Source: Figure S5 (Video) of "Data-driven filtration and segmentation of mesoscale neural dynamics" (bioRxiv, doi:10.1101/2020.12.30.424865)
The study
The authors image calcium through the intact skull over the whole neocortex of awake P21-22 Snap25-GCaMP6s mice (pan-neuronal GCaMP6s) on a rotating disk. They use independent component analysis (ICA) to separate neural signal from artifacts, divide the surface into functional units (domains) and extract time series.

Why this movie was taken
It compares two views of the same recording. Left: the video filtered by ICA to remove artifact components, with domain borders as black lines. Right: the mosaic movie, each domain filled with its average signal at that moment. Colour in both is dF/F, the relative change in GCaMP6s fluorescence, from purple/blue (-0.17) to red (0.38); black is outside the mask. The paper says olfactory bulbs were included in the maps; the two small separate pieces at the top are probably these, but are unlabelled. No stimulus is described. Real-time 1-minute excerpt; analysed recordings were at 10 Hz. No clock or scale bar; original pixels about 6.9 µm.

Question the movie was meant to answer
How does activity vary across the cortical surface over time, and how does the domain-averaged version compare with the filtered video?

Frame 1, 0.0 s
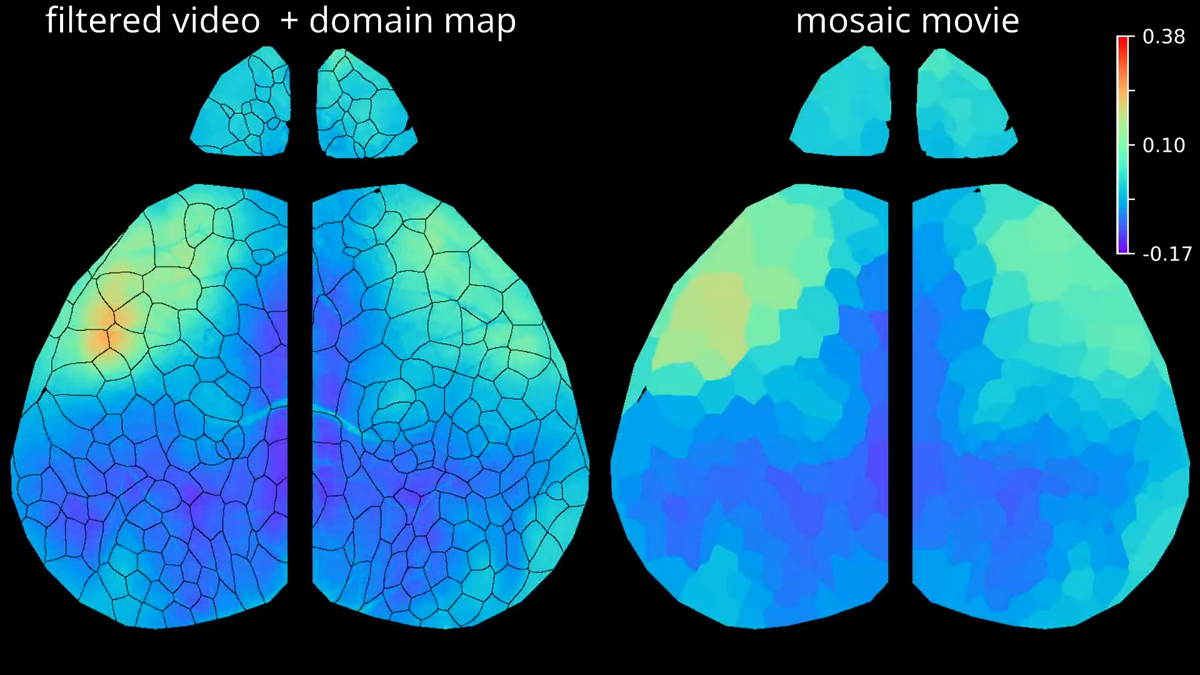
The neocortex of an awake juvenile mouse is running its own ongoing activity here, with no stimulus described. Excitatory and inhibitory neurons carry GCaMP6s: spikes and synaptic input let calcium in, the sensor binds it, and fluorescence rises. Through the skull, each point pools many cell bodies and much neuropil, probably weighted toward upper layers, and the sensor's slow decay smears out individual spikes. Thalamic input, local recurrent circuits, callosal axons and arousal or movement signals normally coordinate such activity across areas. The experiment asks how it is distributed across ICA-derived domains, and what one average per domain preserves.

At this moment, frontal and anterolateral cortex is more active than the rest in both hemispheres, while midline and much of posterior cortex sit below baseline; that means less calcium than their reference level, not necessarily active inhibition. The pattern is roughly mirrored but unequal: one hemisphere has a hot spot, about 0.25 dF/F, in its anterolateral cortex, probably motor or orofacial sensorimotor territory. The presumed olfactory bulbs are intermediate. Domain averaging keeps this front-to-back gradient but flattens the hot spot, so activity there is not uniform within a domain. The thin arc meeting the midline is probably residual vessel signal. One frame cannot show whether activity is spreading or fading.

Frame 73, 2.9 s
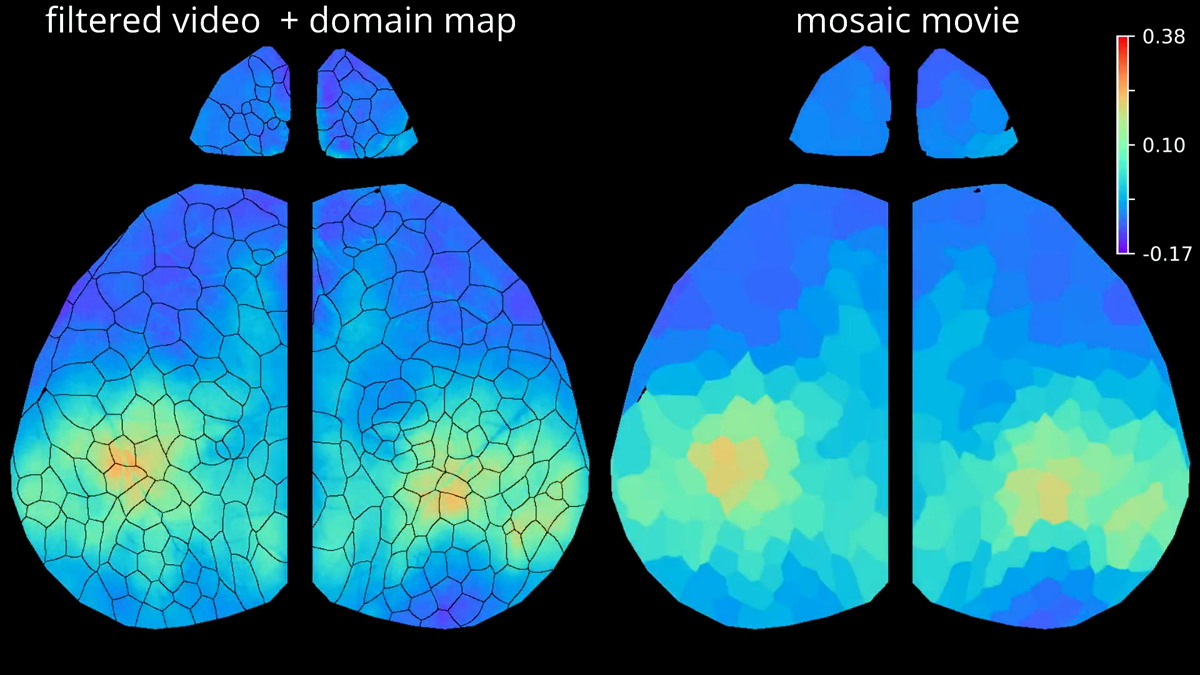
The cortex swaps its active territory from front to back within three seconds, but only at the second attempt. Frontal activity first evens out between hemispheres, the left hot spot fading as the right anterolateral cortex rises, then peaks near both frontal poles at about 1.4 s while posterior cortex sits near the bottom of the scale. Frontal cortex drops to near baseline within half a second and posterior foci appear, stronger on the right (about 0.24 dF/F at 2.0 s). These fade by 2.4 s and weak frontolateral activity returns. Then, in about a tenth of a second, paired posterolateral foci ignite together at 2.8 s, probably in parietal or higher visual areas, and frontal cortex falls below baseline.

The territory between stays near baseline, so this looks more like a switch between networks than a wave crossing the cortex; the failed first event suggests posterior recruitment is not all-or-none. A change in arousal or movement could drive it through thalamic and neuromodulatory input, with callosal axons helping pair the hemispheres; behaviour is not shown. Haemodynamic absorption or filtering may deepen the troughs. The mosaic preserves the switch and the new foci, losing mainly their finer peaks.

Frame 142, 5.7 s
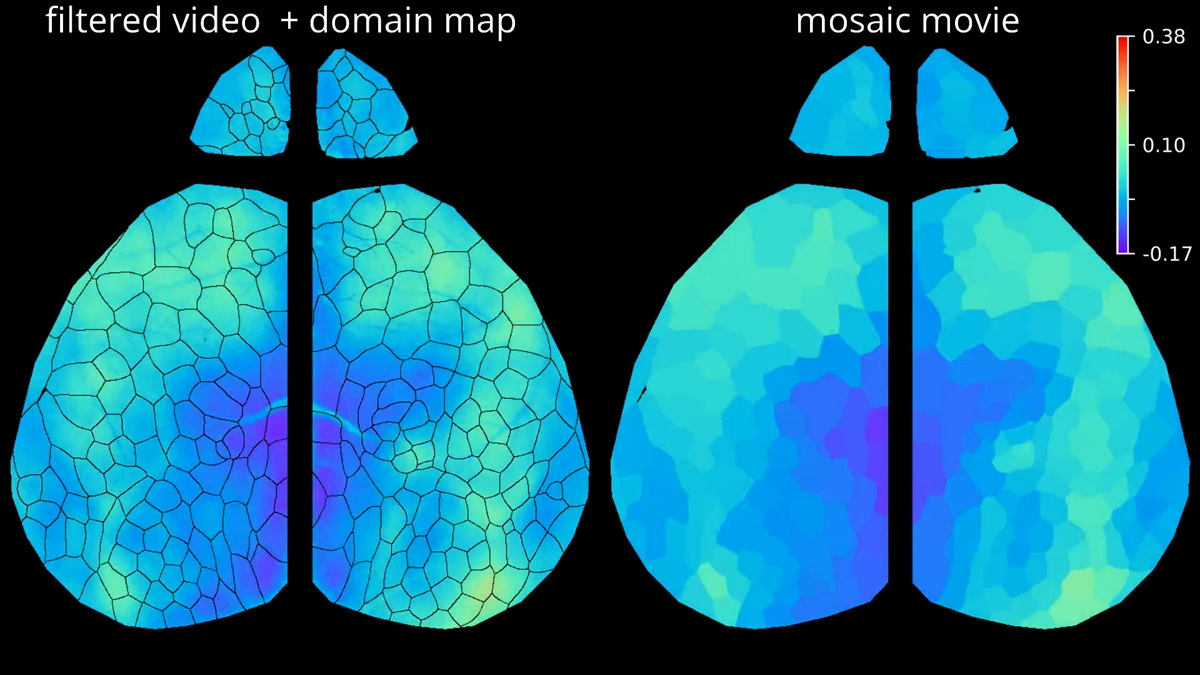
The posterior network builds in pulses to two peaks, then the cortex flips back toward its opening pattern. After a dip at about 3.1 s, posterior activity extends backward and medially, peaking on both sides at 3.7 s (about 0.37 dF/F) together with midline, probably retrosplenial, cortex. Within a quarter second the whole cortex drops and frontal cortex reaches the bottom of the scale. A second posterior peak, farther forward and led by the left (about 0.36), follows at 4.4 s. Frontal and anterolateral cortex then rebounds by 4.7 s, strongest on the right, while medial cortex, probably retrosplenial and adjoining areas, plunges to the scale's bottom. A left posterior focus, probably visual, outlasts that switch by a few tenths of a second, so the networks are not strictly exclusive. Posterior cortex briefly regains a modest lead at 5.2 s, before the weak frontal-lateral, low-midline state seen now.

These reversals suggest competition between recurring network states, perhaps steered by arousal or movement. GCaMP6s decays slowly, so a shared signal, filtering or haemodynamics may exaggerate such steep falls. The midline arc stands out when medial cortex dims, supporting a vessel origin. The mosaic keeps each reversal but lowers both peaks to about 0.31.

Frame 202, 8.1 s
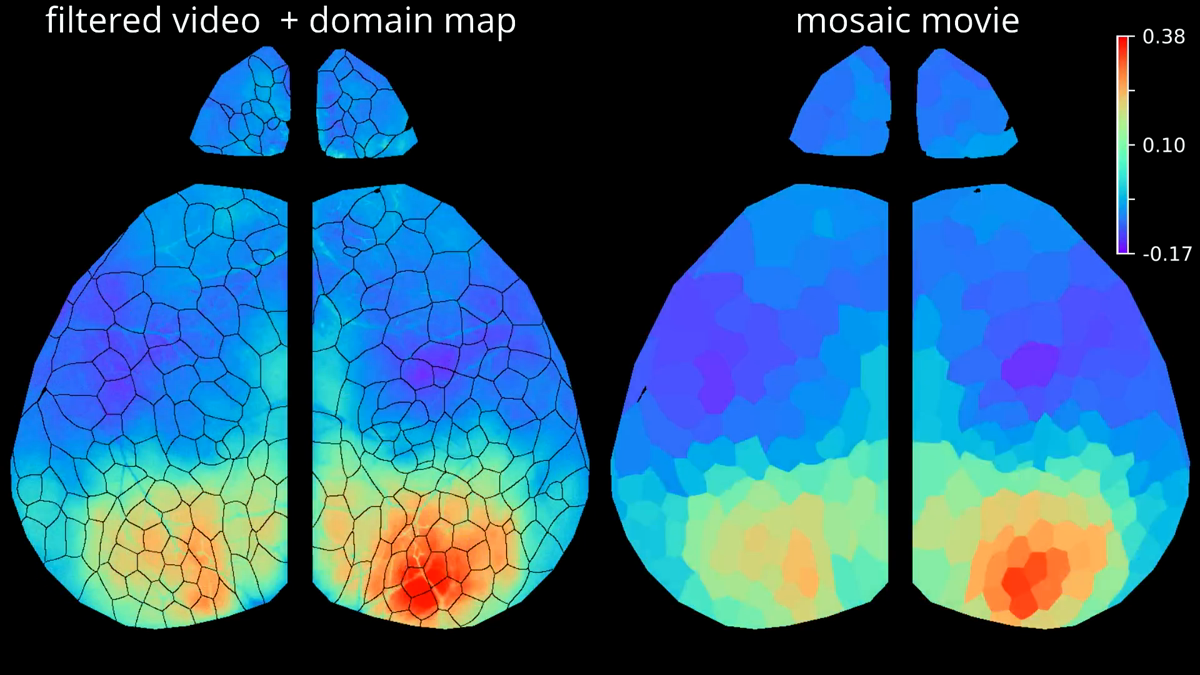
The cortex passes through several brief regional patterns, including a one-sided posterior event, then ignites both posterior cortices. At 6.1 s paired frontomedial and lateral foci are active, probably secondary motor and somatosensory cortex. Central foci then rise, the right slightly before the left at 6.4 s, perhaps in limb or trunk sensorimotor areas, while posterior cortex falls deeply. This could reflect a movement, though none is shown. Activity broadens backward, and at 7.0 s left posterior cortex fires alone to about 0.36 dF/F; it remains modestly active at 7.3 s while the right is low, so callosal coupling does not enforce symmetry.

Brief posteromedial activity on both sides at 7.6 s fades, then both posterior cortices surge within about 0.1 s at 8.1 s, the right to about 0.37. This matches, but does not exceed, the peak at 3.7 s. The territory is probably visual with adjoining retrosplenial cortex, recruited by thalamic or recurrent excitation; anterolateral cortex is low. The central foci show that simple front-back switching was too narrow a description.

The mosaic keeps these patterns, but sits about 0.04 higher than the filtered video at 6.5 s, probably because the whole-cortex mean is handled differently.

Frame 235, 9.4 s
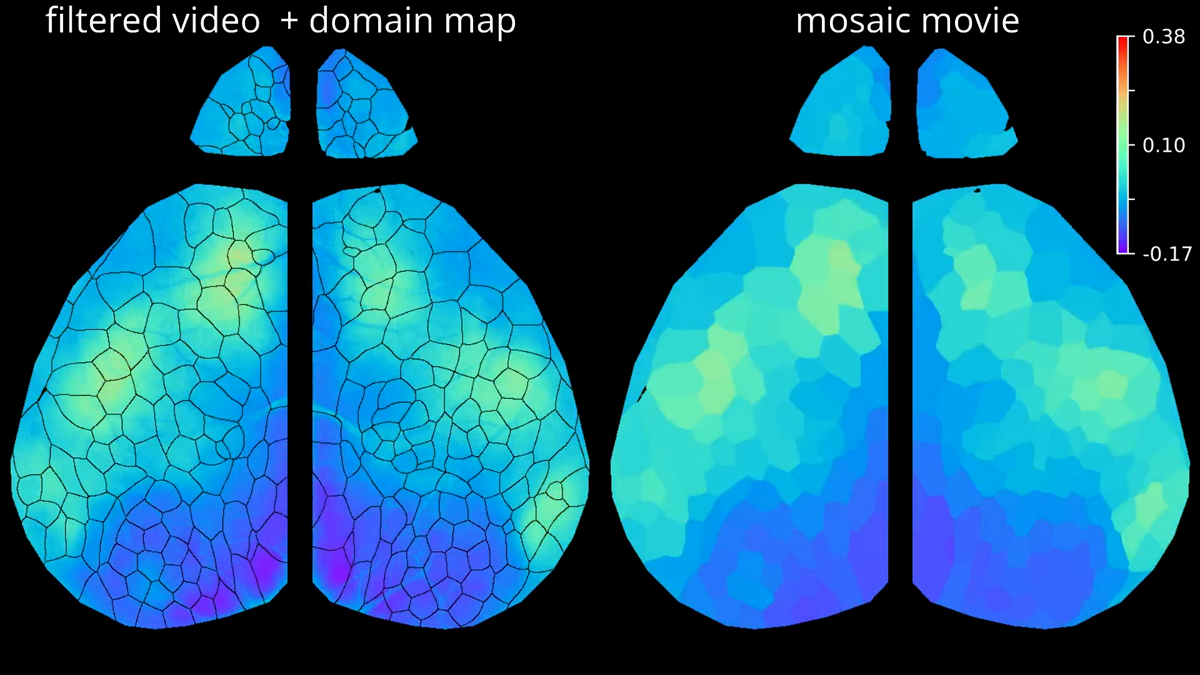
The posterior surge collapses, and cortical activity shifts forward in stages. The right posterior peak roughly halves within 0.2 s, faster than GCaMP6s usually unbinds calcium, so filtering or haemodynamics probably steepens the fall. The left posterior focus re-fires at 8.5 s, so dominance changes sides. By 8.7 s medial posterior cortex, probably retrosplenial, is below baseline while its lateral neighbours stay modestly active: the two had risen together but can uncouple.

Activity then gathers by 9.1 s into a bilateral central-parietal band, replaced by 9.4 s with paired frontomedial and lateral foci as posterior cortex sinks. The intermediate band makes this less like a pure switch, but the last step jumps to separate foci, arguing against one smooth wave. These foci resemble the 6.1 s pattern, perhaps a recurring motor-somatosensory network linked by reciprocal corticocortical axons.

The mosaic keeps this sequence, though its overall level is again raised at 8.3 s.

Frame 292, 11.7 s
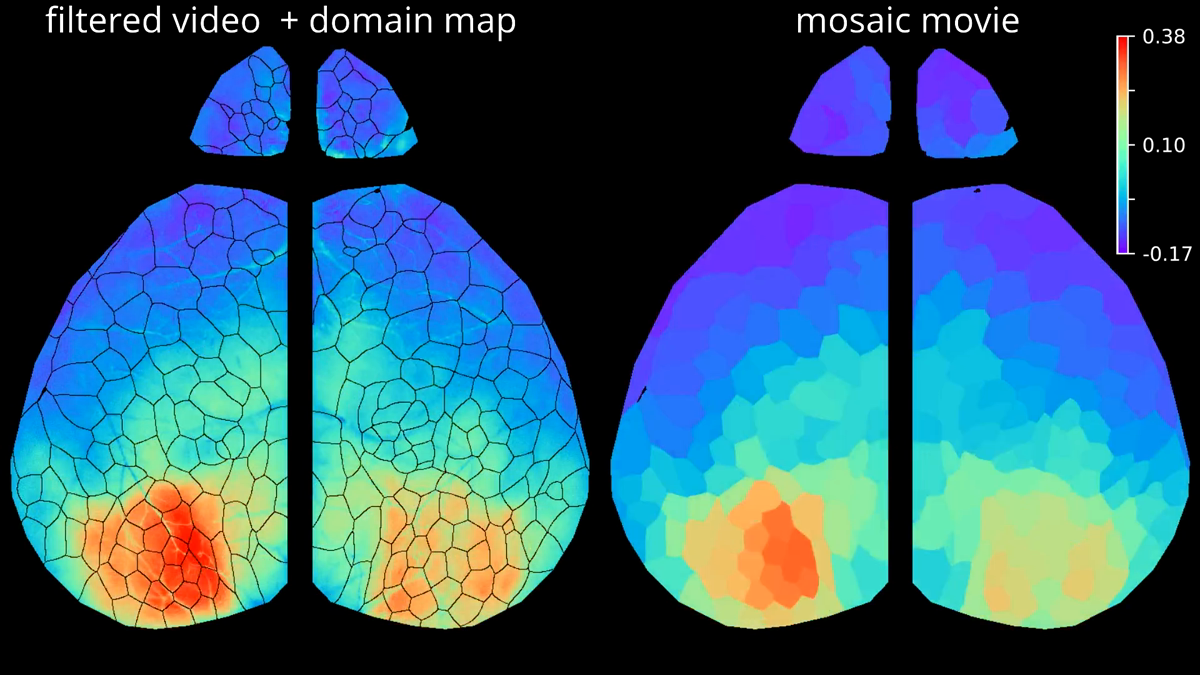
Posterior cortex is recruited twice, first on one side and then on both. The frontomedial and lateral foci fade by 10.1 s, leaving small mirrored central-parietal foci, probably somatosensory or parietal association areas. At 10.5 s the right posterior cortex fires to about 0.35 dF/F with a weaker right anterolateral focus, while its left counterpart stays near or below baseline. By 10.9 s that event is gone; by 11.3 s both posterior cortices are active, and the left now reaches the scale's top as frontal cortex sinks.

The left focus has a sharp medial edge along domain borders, suggesting recruitment of one area, probably primary visual cortex, by thalamic or local recurrent excitation. Alternating dominance suggests each hemisphere can ignite independently, with callosal input only biasing its partner.

The midline arc now looks darker than active tissue, as expected of a vessel that changes little. The mosaic keeps the foci but sits lower at 10.5 s and higher at 10.9 s, strengthening the global-mean explanation.

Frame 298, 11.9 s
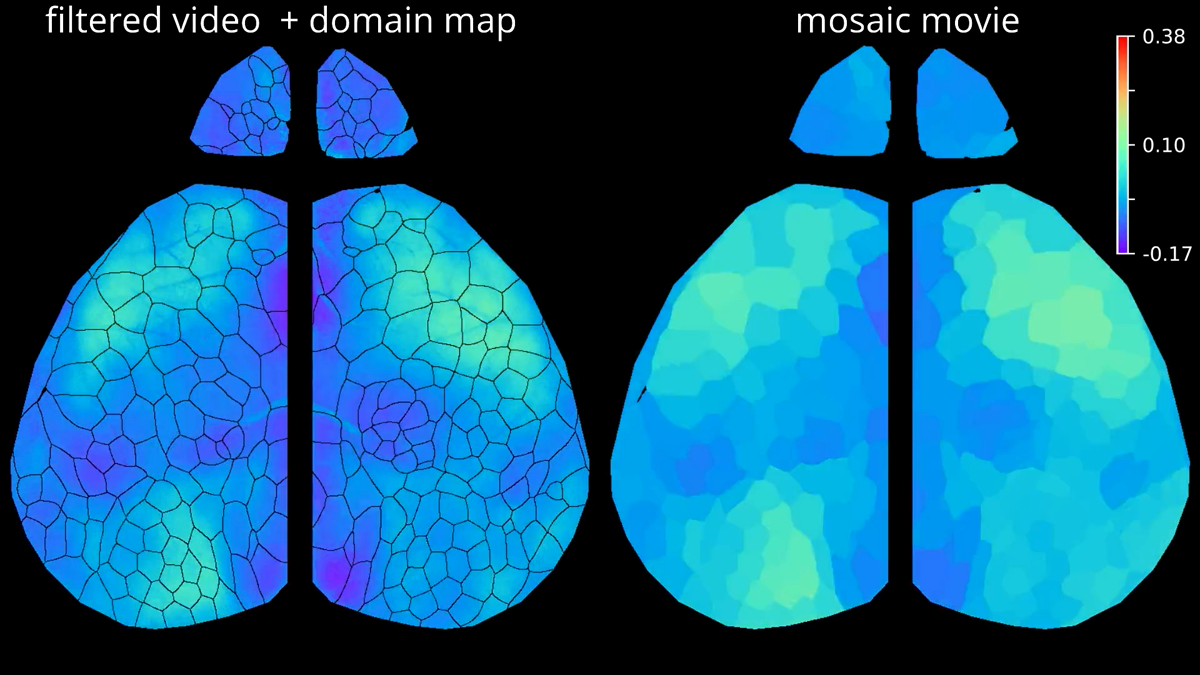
The posterior event shuts off across both hemispheres in about a tenth of a second, and frontolateral cortex takes over, more strongly on the right. Left posterior cortex drops from near the scale's top to roughly 0.1 dF/F, then shrinks to a medial wedge that keeps its sharp inner edge. Its lateral neighbours fade further, so this probable primary visual core outlasts the surrounding higher visual areas. Medial cortex, probably retrosplenial and cingulate, falls below baseline.

The main fall coincides with the first frontal rise, which then continues, resembling the opening pattern. This suggests a shared switch, perhaps movement or arousal, rather than a travelling wave. Such a drop is too fast for GCaMP6s unbinding alone, so filtering or a global signal probably contributes.

The mosaic keeps this reversal, but its presumed olfactory bulbs jump while the filtered ones barely change. That apparent bulb activation is therefore probably a global offset, not neuronal.

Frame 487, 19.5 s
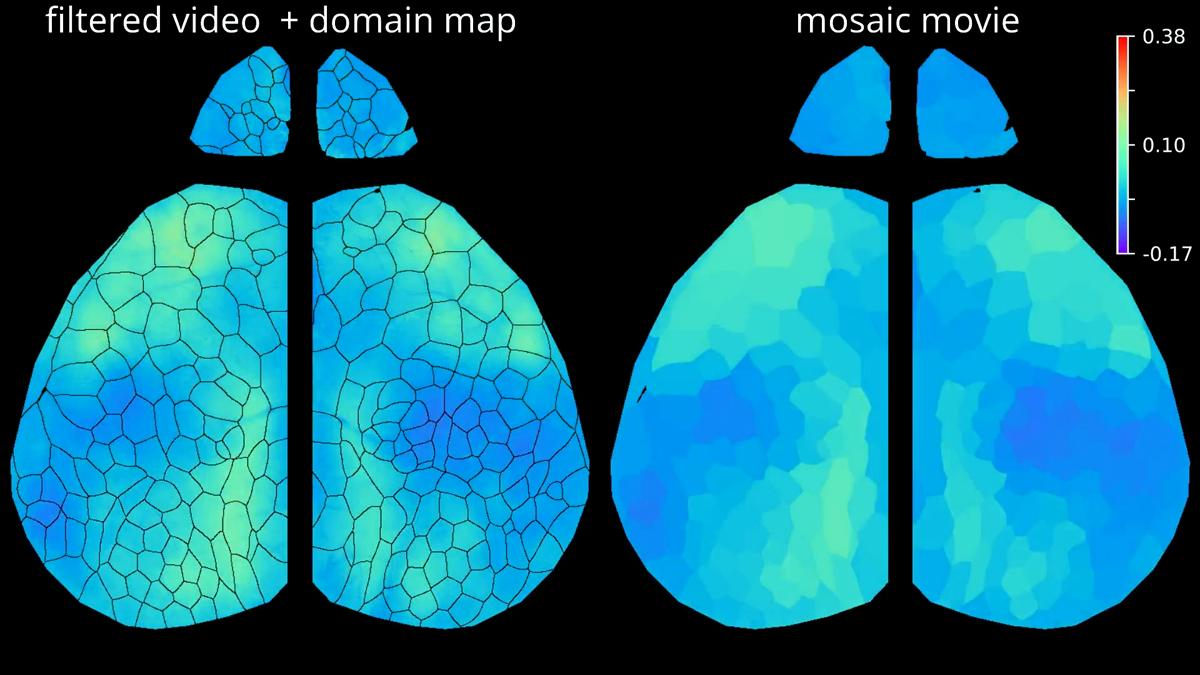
Posterior cortex fires repeatedly in this interval, on both sides or one, before the cortex settles into a weak mixed pattern. At 13.1 s central-lateral cortex, probably somatosensory, is active on both sides, and posterior midline cortex, probably retrosplenial, falls to the scale's bottom. Both visual territories peak at 14.3 s, about 0.3 dF/F. By 15.4 s only the hindmost right cortex is active while the left visual territory is below baseline; frontal and lateral cortex takes over near 16.1 s with visual cortex low. Both posterior cortices fire again at 17.1 s, the right near the scale's top. After a quiet moment at 18.2 s, left parietal-posterolateral cortex fires to about 0.36 at 18.4 s, far exceeding the right.

Now activity is weak everywhere. Frontal cortex is slightly raised, and a faint medial strip, clearest on the left at about 0.08, lies just beside the midline, probably retrosplenial or adjoining medial visual-parietal cortex. Frontal and medial cortex can therefore be modestly raised together, but this is not a strong joint event. The changing side and position of the posterior peaks suggest separate local or thalamic drive within a shared posterior network. The mosaic keeps the peaks at lower amplitude and the faint strip, but sits higher at 18.2 s.

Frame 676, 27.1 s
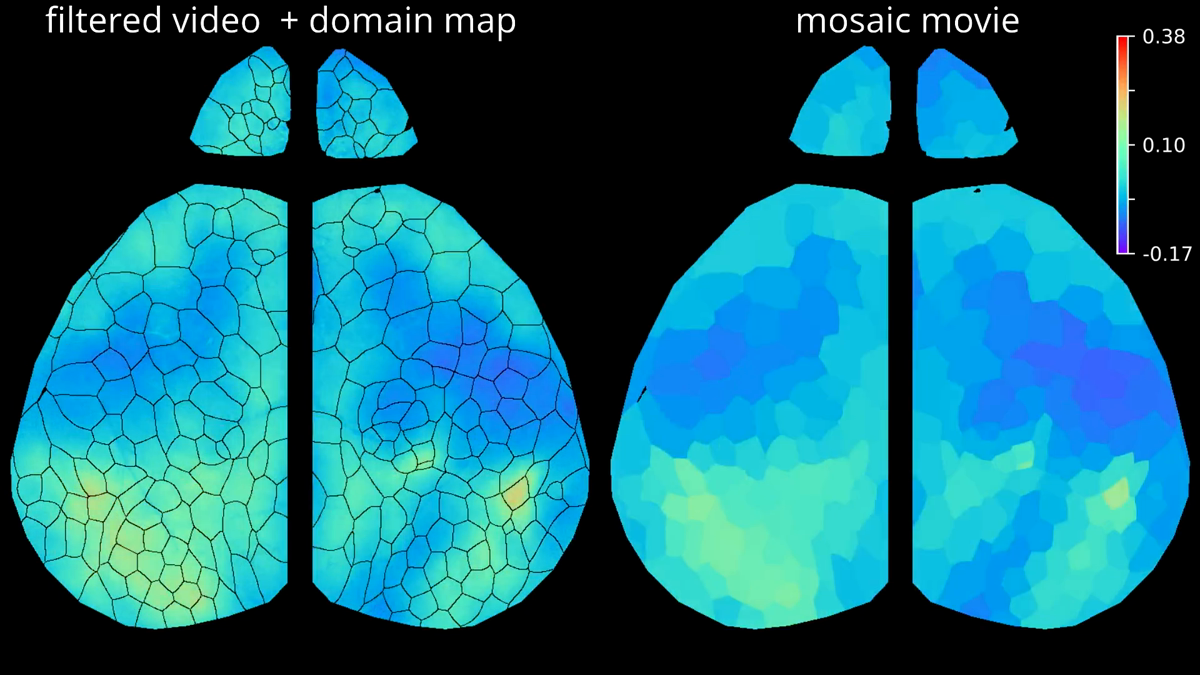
The two hemispheres diverge repeatedly, and the lead changes sides several times. At 20.2 s both frontolateral territories are active while posterior midline cortex, probably retrosplenial, is at the scale's bottom, so the weak frontal-medial pairing has already broken; by 20.8 s the medial strip has only recovered to near baseline between two low visual territories. Right central-medial cortex leads at 21.9 s, then left posterior cortex, probably visual, at 22.5 s (about 0.26 dF/F) with paired frontomedial and lateral foci. By 24.4 s the right posterolateral cortex leads, reaching nearly 0.3, while left posterior cortex is deeply low.

That right-sided activity partly encircles a quieter patch, perhaps higher visual areas active around primary visual cortex, the reverse of the core that outlasted its neighbours at 11.9 s. The lead flips again: at 25.4 s left posterior cortex fires to about 0.3, and by 25.8 s right posterior cortex has plunged to the scale's bottom while lateral cortex is active on both sides. A broad bilateral event at 26.4 s decays into the present pattern, with left posterior cortex broadly active and the right limited to small foci.

One-sided thalamic or local drive could explain this, yet the low frontal-central bands are mirrored, so some shared control persists. The mosaic keeps the lateralization but sits higher at 25.8 s, making that trough shallower.

